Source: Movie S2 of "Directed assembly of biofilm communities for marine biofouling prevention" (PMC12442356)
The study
The authors isolate marine bacteria from vessel hulls, grow them as biofilms alone or in mixed communities, and test how cyprids (the larval stage that settles) of the barnacle Amphibalanus improvisus respond to surfaces carrying them.

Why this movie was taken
It records cyprids on a biofilm of a single vessel isolate, H02 (called H2 in the caption; Alteromonas oceani). A companion film, Movie S1, shows cyprids on a clean PVC coupon without biofilm. In the paper's settlement assays, biofilms were grown for 48 h at 28°C on PVC coverslips, the medium was replaced by a droplet of artificial seawater (22 ppt), and 3-day-old cyprids were added, 10 per coverslip; it is not stated whether the filmed sample was prepared in exactly this way. Single panel, colour image; no fluorescent marker or stain is mentioned for the movie. The biofilm-covered surface fills the field. No clock or scale bar is visible in the frames supplied, and frame interval, playback speed and magnification are not given.

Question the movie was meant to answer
How do cyprids behave on a surface covered by this biofilm?

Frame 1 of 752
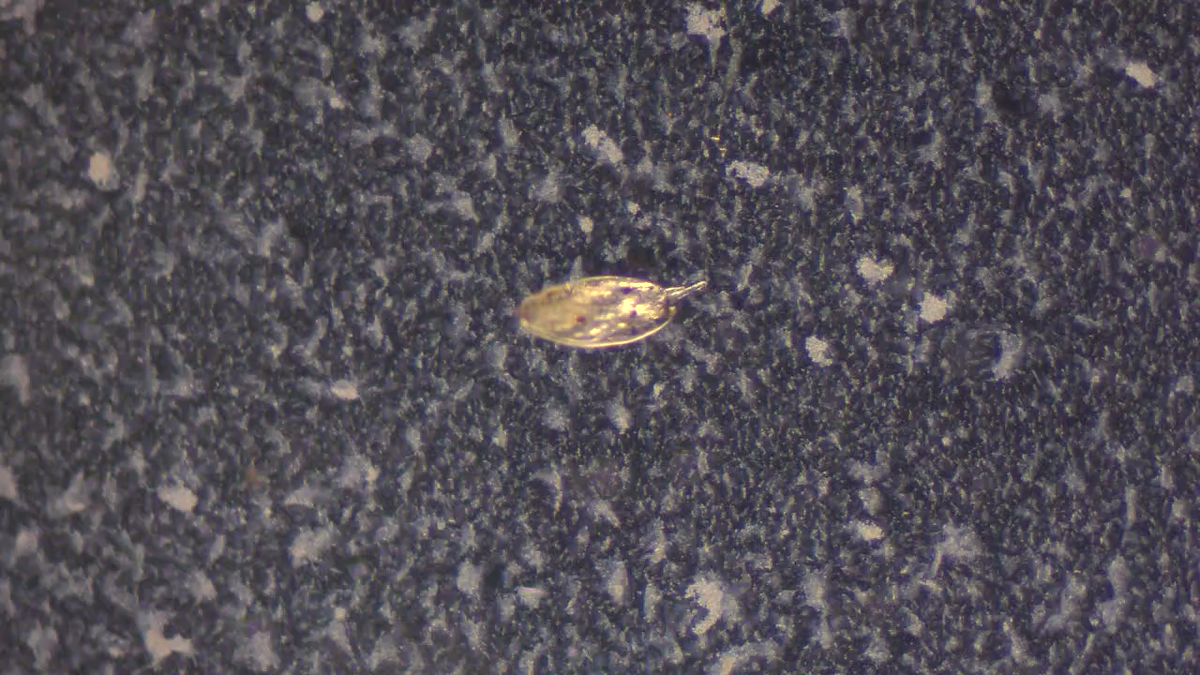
A barnacle cyprid is on or just above a biofilm of *Alteromonas oceani*, with what are probably its paired antennules reaching out from one end of the carapace. The cyprid is the non-feeding settlement larva, living on stored lipid while it looks for a place to attach permanently. In barnacle cyprids generally, six pairs of thoracic limbs drive swimming, while the antennules do the exploring: their attachment discs hold temporarily by a secreted adhesive, and their setae sense surface chemistry and texture. An accepted site is fixed with cement before metamorphosis; a rejected one is left.

The biofilm is bacteria held in secreted matrix. It forms a patchy mat with denser clumps, probably thicker aggregates, though individual cells are not resolved. It could present chemical cues, change how well the discs grip, or both, and the movie asks whether the larva walks, lingers, swims off or attaches here.

At this moment the larva still has its closed, spindle-shaped carapace, so it has not metamorphosed. The extended appendages leave the blunter end, where bright droplets, probably oil reserves, are concentrated; both features suggest that this end is the front. The posture fits probing, but one frame cannot show whether the discs are gripping, whether the animal is stepping, or whether it has cemented.

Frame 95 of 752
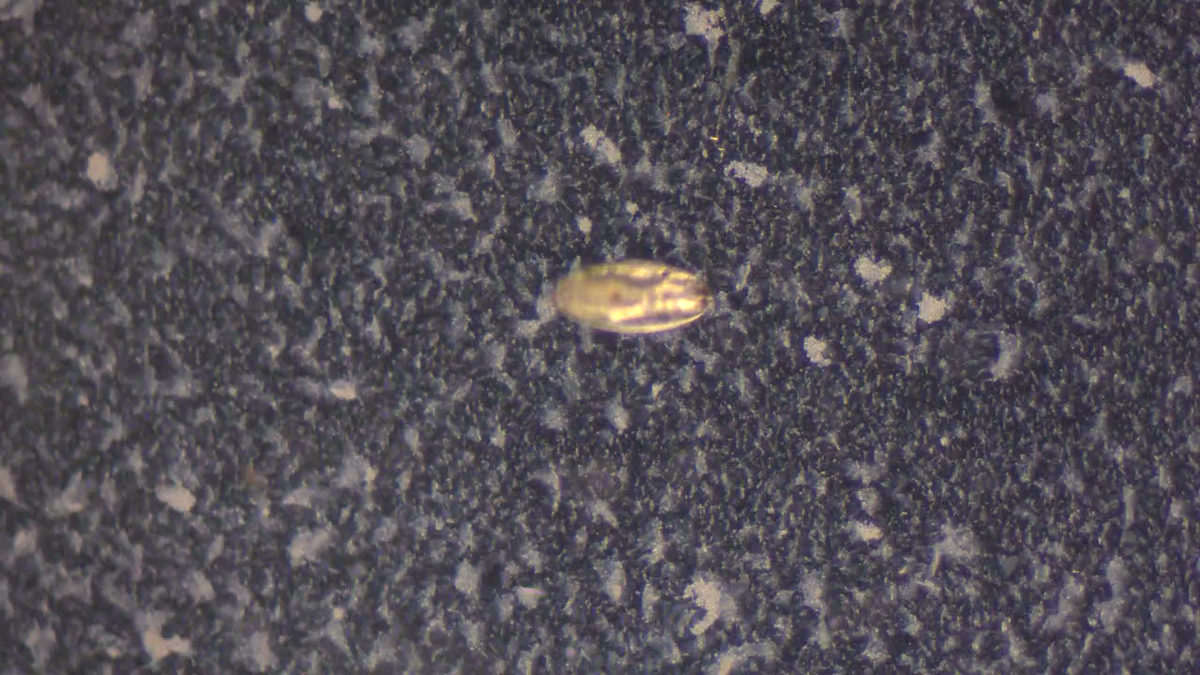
The cyprid is holding on by its antennules while the rest of its body moves. The antennule tips stay at the same spot on the biofilm as the carapace swings wide around them, rear end leading, swings back, and does the same again. This settles the earlier doubt: at least one attachment disc is probably gripping, most likely with temporary adhesive, though cement or trapping in the matrix would also hold the tips. In other cyprids, swinging the body about an antennule attachment is the defining movement of inspection, the close testing of one spot (PMC5378130).

The thoracic limbs probably drive the swinging. Bristle-like setae fan out along the ventral edge, and the body blurs several times in fast movements. Against a fixed anchor, the kicks turn the larva instead of propelling it. Reorientation during inspection is the likeliest purpose; an attempt to pull free is also possible.

By the end, the larva has rolled from its side to a more upright, back-up posture and shifted forward over the anchor point, hiding the antennules. The grip can no longer be checked, and no clear step or departure has occurred.

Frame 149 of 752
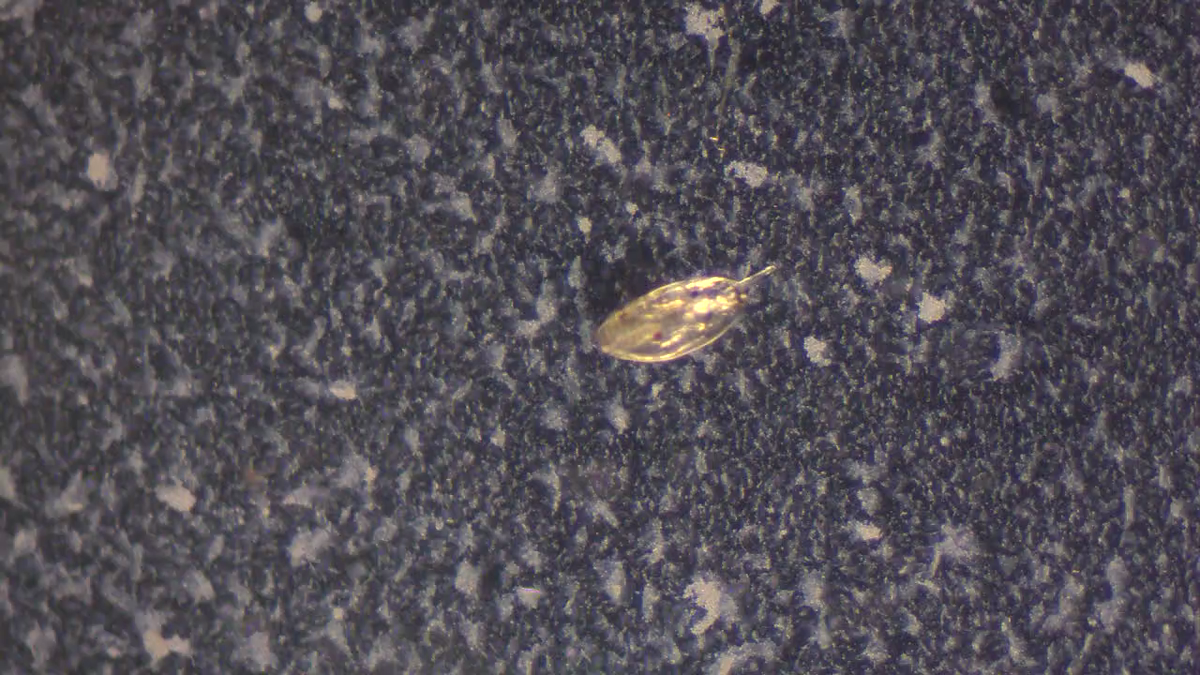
The cyprid pauses, then moves forward along its own axis with an antennule stretched out ahead, probably starting an exploratory step. At first the body stays almost in place while a short appendage shows at the front and bristle-like setae, probably of the thoracic limbs or tail, project near the rear. The carapace then advances by less than half its length and turns, so that the front tilts one way and the rear the other.

The extended antennule's tip also moves forward, so this tip is not cemented or permanently trapped in the matrix. In cyprids generally, the two antennules grip alternately while walking; here the second is not resolved, so an active step cannot be separated from a limb-driven lunge or drift while reaching.

Paired dark spots toward the leading end are probably the compound eyes, supporting the earlier choice of front. The biofilm the larva has just uncovered is darker than the mat around it. The edge of this patch already showed beside the larva in the first frame and was just as dark then, so it is probably a thin place in the mat rather than fresh damage or a moving shadow. The larva has neither settled nor left.

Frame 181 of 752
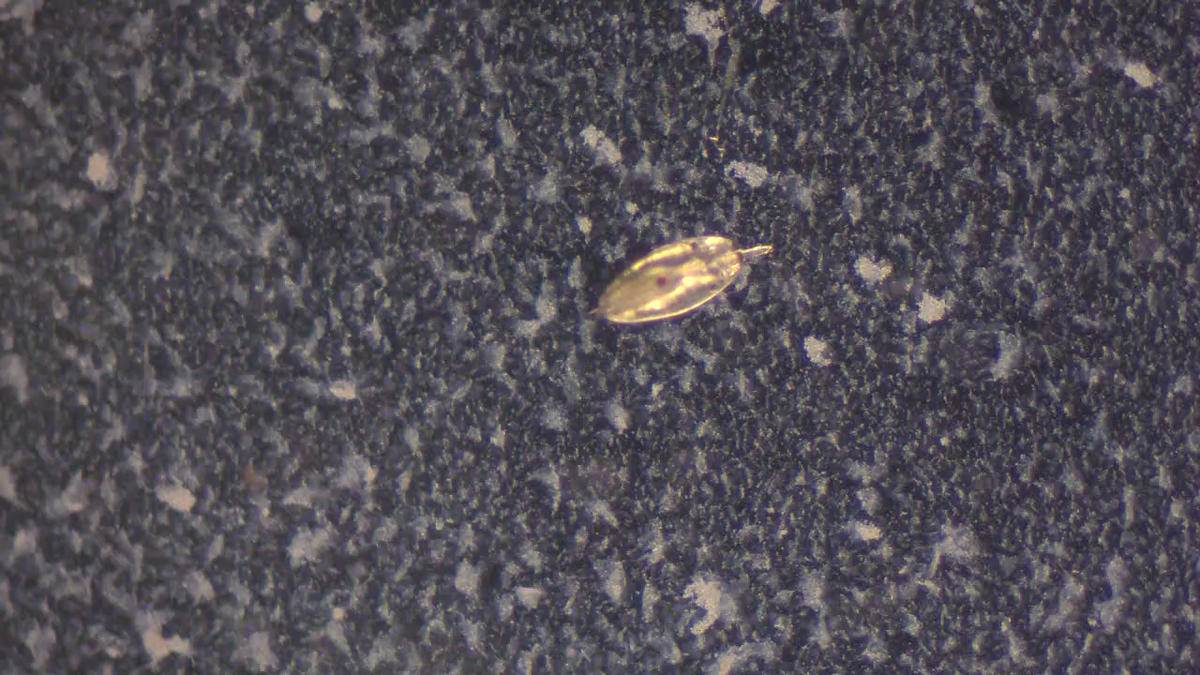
The cyprid lingers, then makes a quick sideways swing and roll with an antennule still extended. For most of the interval the body only rocks slightly, while the antennule tip shifts by roughly a tenth of a body length. The carapace then sweeps sideways by about a third of its length, blurring briefly. The tip shifts much less than the body, which fits flexible or intermittent contact with the biofilm, though a firm grip is not shown.

Scattered droplets give way to long bright bands, and a reddish mid-body spot lies nearer the midline, so the larva has probably rolled. The speed suggests a thoracic limb kick, but no limbs are resolved; a pull by the antennule muscles is also possible. The swing could change where the antennules probe, or be an attempt to leave.

The dark patch beside the larva keeps its place and darkness as the body moves, as a thin area of mat would, and the biofilm exposed on the other flank has its usual clumps. The larva has neither travelled far nor settled.

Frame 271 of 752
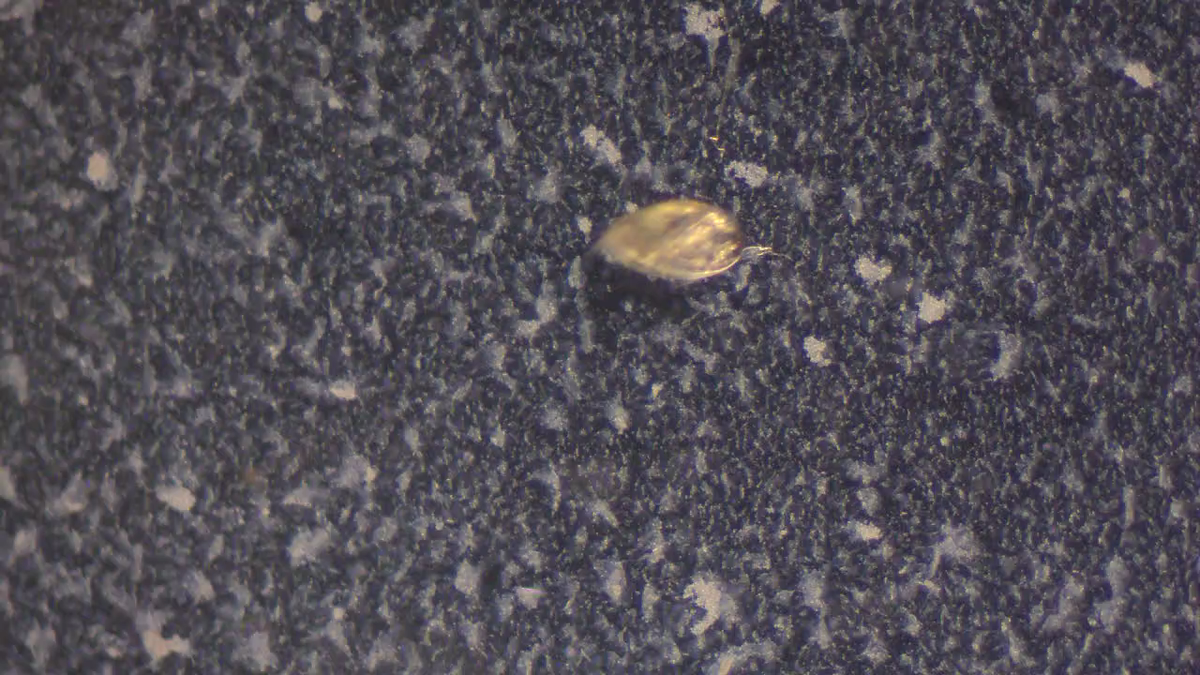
The cyprid holds one spot on the biofilm with its antennules, then lifts its rear end off the surface. The antennule tip stays beside the same clumps throughout, while the rear swings to one side early on and the body then rocks only slightly. The hold looks firmer than in the last stretch. Because this tip shifted earlier and is now fixed, reversible adhesion is the likeliest explanation, though snagging in the matrix or newly released cement cannot be excluded. In other cyprids, a secure but temporary pivot is made by pressing the whole disc onto the surface for several seconds (PMC3708932).

By the end the carapace looks shorter and the rear is blurred while the antennules remain sharp, as expected if the larva tilts head-down; motion may add to the blur. The carapace has also rolled, hiding its lengthwise bands and showing a deeper flank. Antennule muscles or thoracic limb kicks could drive this, for close probing or pulling free. A dark area emerges along one flank as the body slowly edges sideways off it. It is the lower part of the dark patch in the mat, not a shadow cast by the rising body, because each part is already dark when first exposed and does not deepen.

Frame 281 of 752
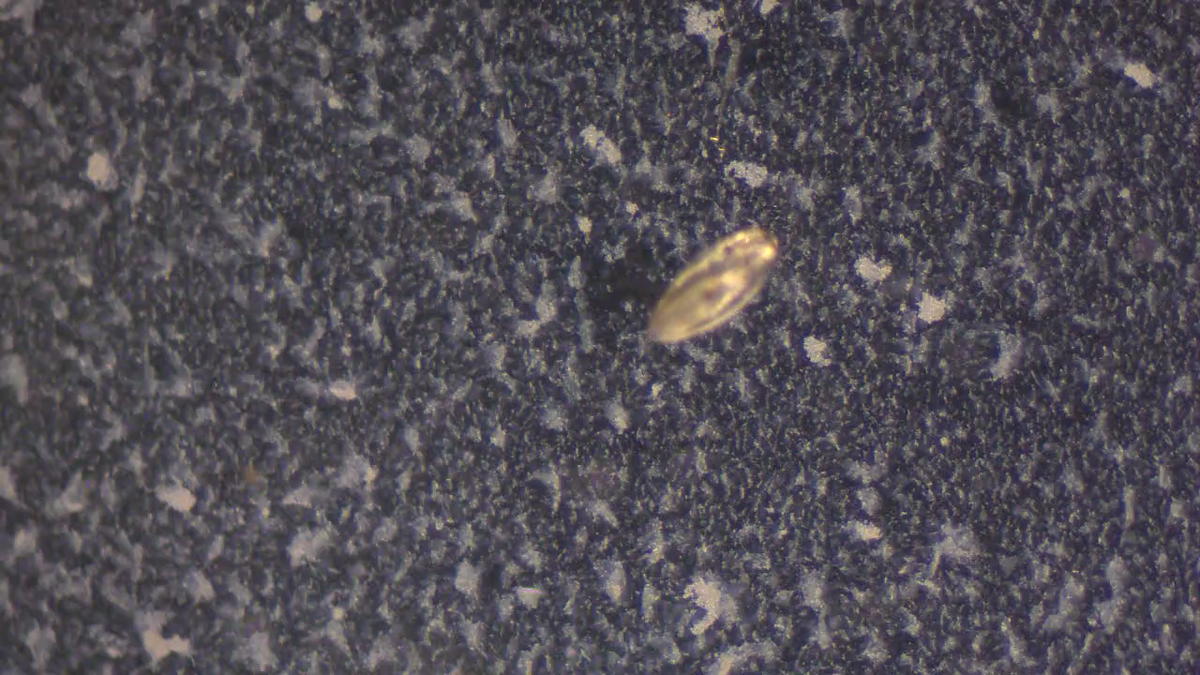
The cyprid pivots on its antennules, then its body slides sideways over the spot they were holding, and it may be letting go of the biofilm. At first the antennule tips stay beside the same clumps while the carapace looks shorter, as if its rear is lifted further. The rear then swings through roughly half a right angle and the body rolls to a slimmer view. The tips hold through this turn, further evidence of a real grip.

The body then blurs and moves by about a fifth of its length, more across its own axis than along it, so the front covers the former anchor point. Thoracic limb kicks probably drive this, though none are resolved. With the antennules no longer visible, they could have released, folded back or be gripping underneath. The soft-edged carapace above sharp biofilm suggests lift-off, but motion could blur it.

The dark patch stays in place instead of following the larva, as expected of a thin area in the mat.

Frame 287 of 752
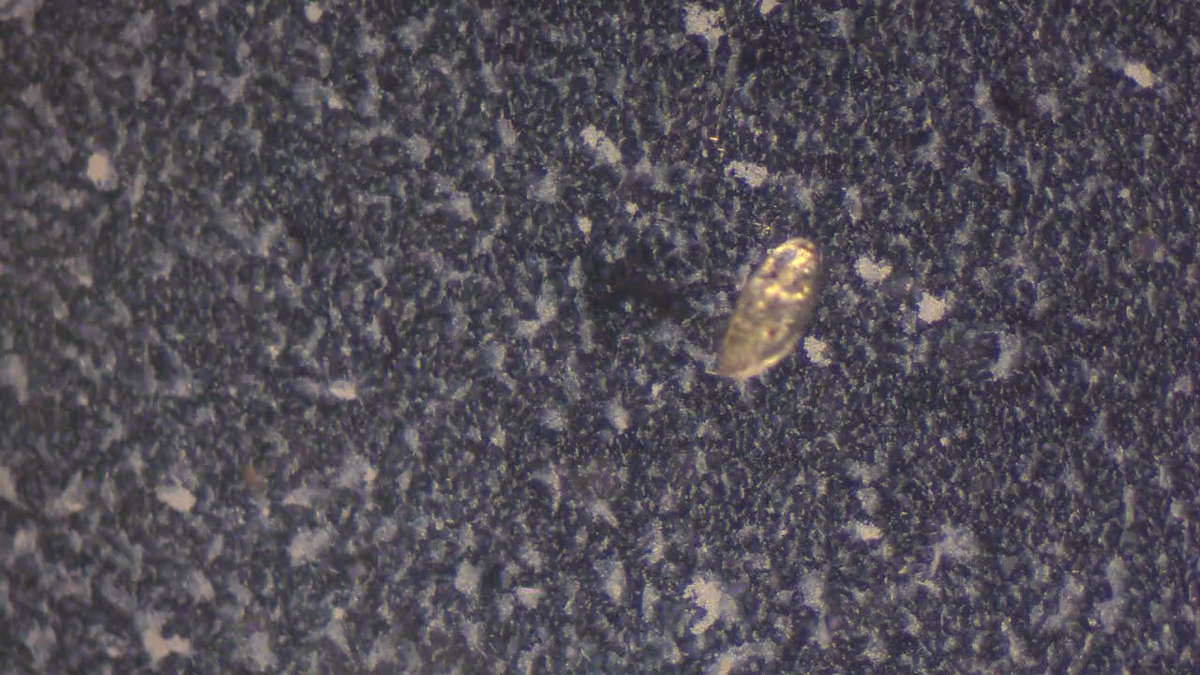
The cyprid has not swum off: it swings and rolls close to its last position, so the sideways slide at frame 281 was repositioning or a failed pull rather than a departure. The rear sweeps through about half a body length while the front shifts about a fifth, as expected if the larva is still restrained near its front by a flexible antennule. A few bright flecks lie just ahead of the front and could be the antennule tips, but no shaft joins them to the body, so brief release with a turn is equally possible. The roll is abrupt, replacing the slim view with a broader flank and bringing the reddish spot into clear view. A thoracic limb kick is the likely motor, though only a fine projection, probably a tail seta, shows at the rear.

The dark patch now lies fully exposed as the larva moves away, showing that the biofilm is probably thin there. No permanent attachment is evident.

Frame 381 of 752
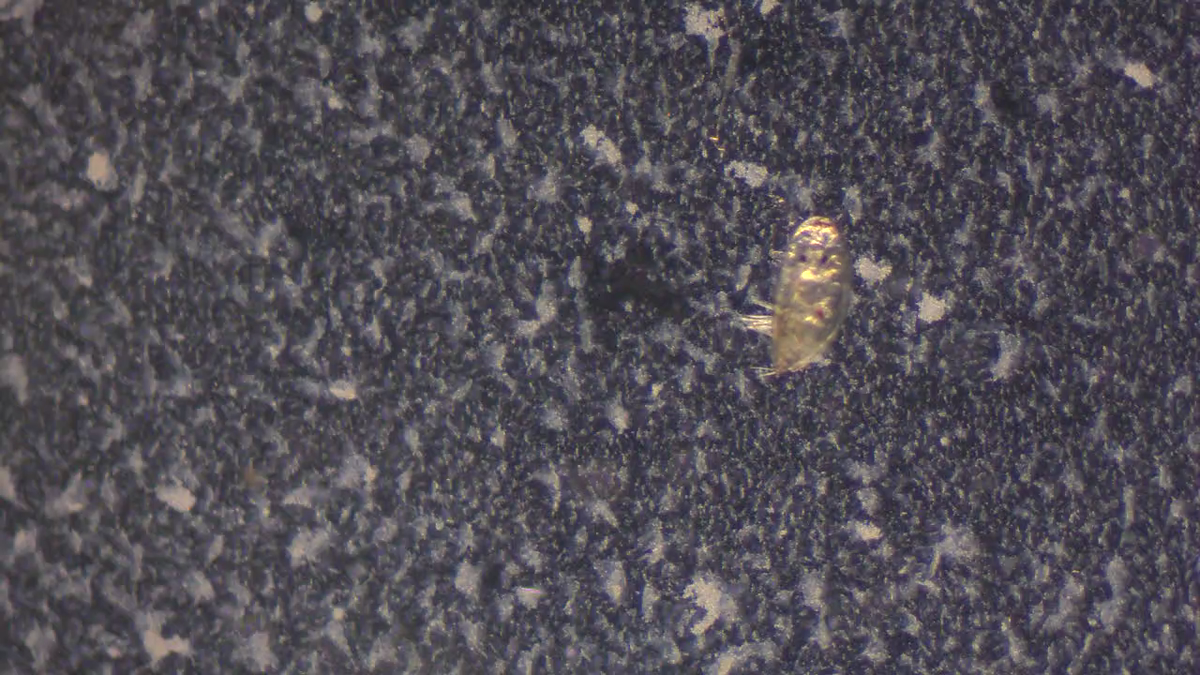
The cyprid is beating its thoracic limbs but going almost nowhere, which makes those limbs the likely motor for the earlier swings. After a nearly still start, the rear swings out by more than half a body length and back, with the body blurred, before any limb shows clearly. Bristle-like setae then fan from the side of the rear half, are almost entirely withdrawn, and project again as a bundle, separate from finer, probably caudal, setae at the rear tip. At both extensions the paired eye spots are visible together, so the view is oblique rather than a pure side view.

Despite these strokes, the front ends only about a sixth of a body length from where it began, while the rear ends about a third away. Limbs that normally drive swimming should carry a free cyprid away, so the antennules are probably still tethered, by temporary adhesive or tangled matrix. The bright flecks just ahead of the front stay within about a quarter of a body length of one spot and may be the antennule tips, but their shafts are not resolved, so weak strokes by an untethered larva remain possible. Whether the beating is a bid to escape or part of repositioning is unclear. The dark patch stays fixed in the biofilm, and the larva still shows no sign of settling.

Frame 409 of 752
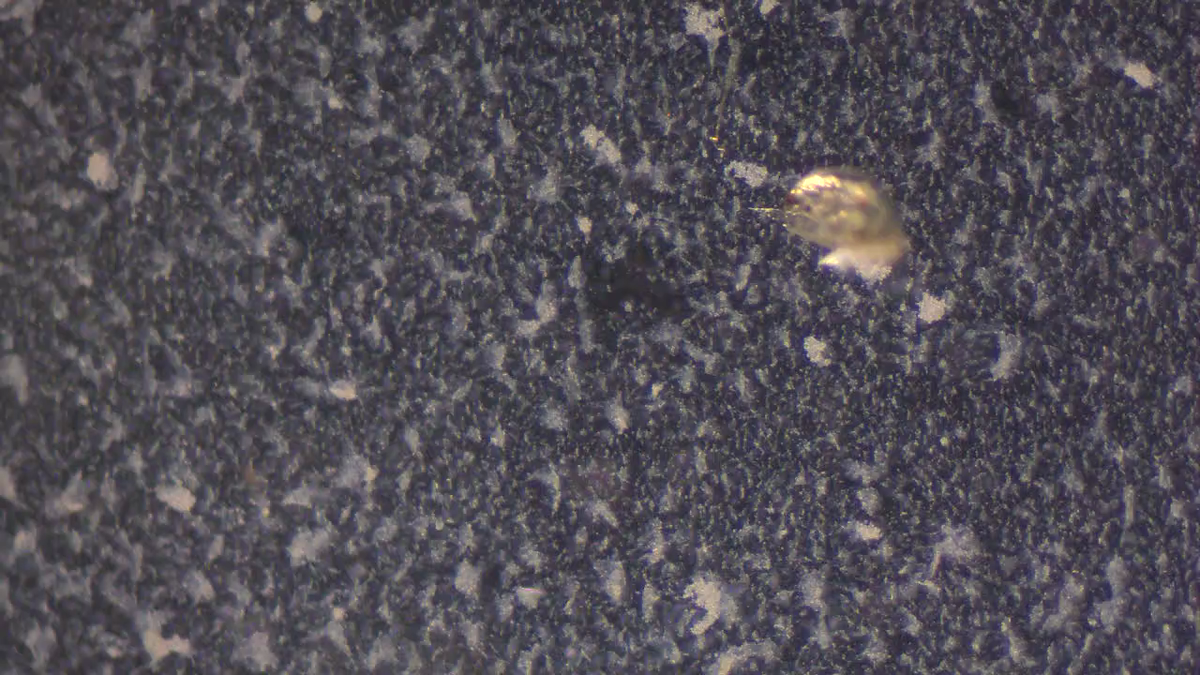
The cyprid moves forward, extends its antennules sideways from the front, then pivots around them with its thoracic limbs beating. After a quiet start with the limb setae held out, the body advances by about a third of its length. The antennules come into view, and their tips then stay within roughly a tenth of a body length of one spot while the carapace turns through more than half a right angle. This is better evidence for a tether than at frame 381, when only flecks showed ahead of the front. The contact is probably a fresh temporary grip, although flexible matrix snagging the tips could also hold them.

The setae fold in, then fan out from the ventral side as the rear swings away, so limb thrust probably drives the turn. By the end the body looks foreshortened and its rear blurs while the antennules stay sharper, suggesting a tilted, head-down posture. This could be close probing or pulling to get free. A biofilm clump uncovered behind the larva is still present, so its activity has not stripped everything beneath it.

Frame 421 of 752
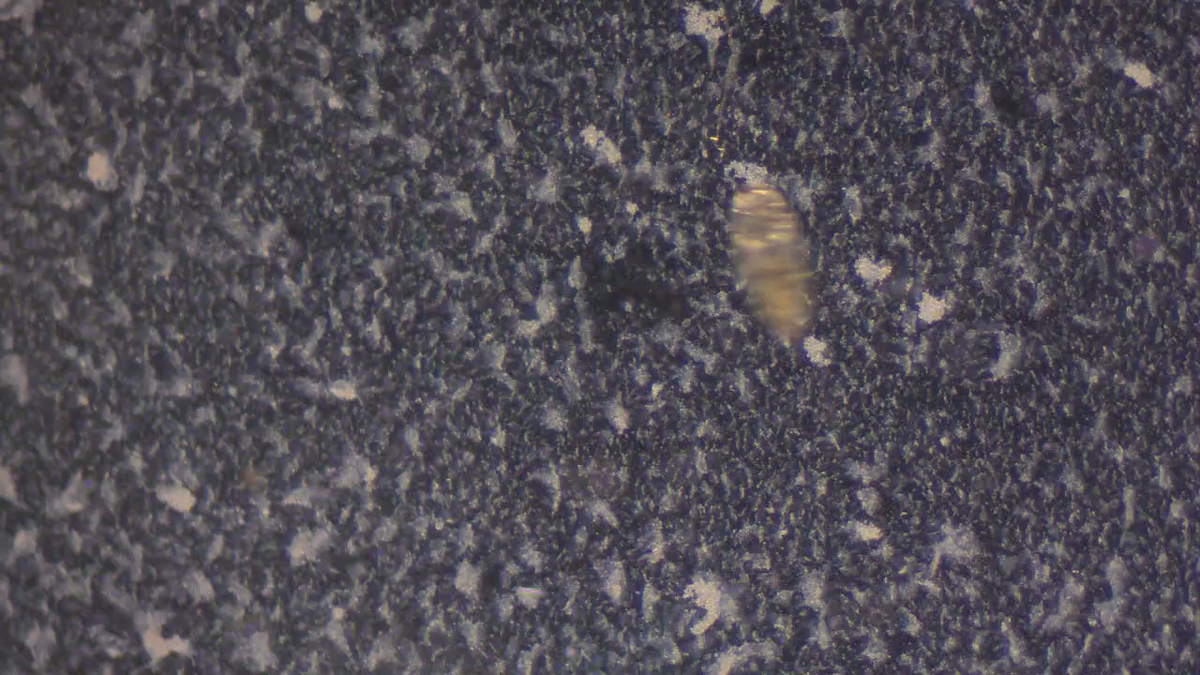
The cyprid lowers out of its head-down tilt while swinging its rear around a front that moves much less, so the antennules probably still tether it. While visible, their tips stay at almost the same spot on the biofilm and the carapace closes in on them, then covers them. The rear sweeps through about four-fifths of a body length, turning the larva by roughly half a right angle, whereas the front shifts about a quarter. The carapace also lengthens in view, as expected if the rear drops toward the surface.

A pale, blurred projection on the ventral side near the rear moves with the body, then disappears before the main swing slows. It is probably the thoracic limbs beating and folding in, although a bright carapace flank is possible. At the end the droplets smear crosswise, indicating a fresh, fast sideways jerk or roll. The larva could be repositioning or still trying to break free; with the antennules hidden, release at the last moment cannot be excluded.

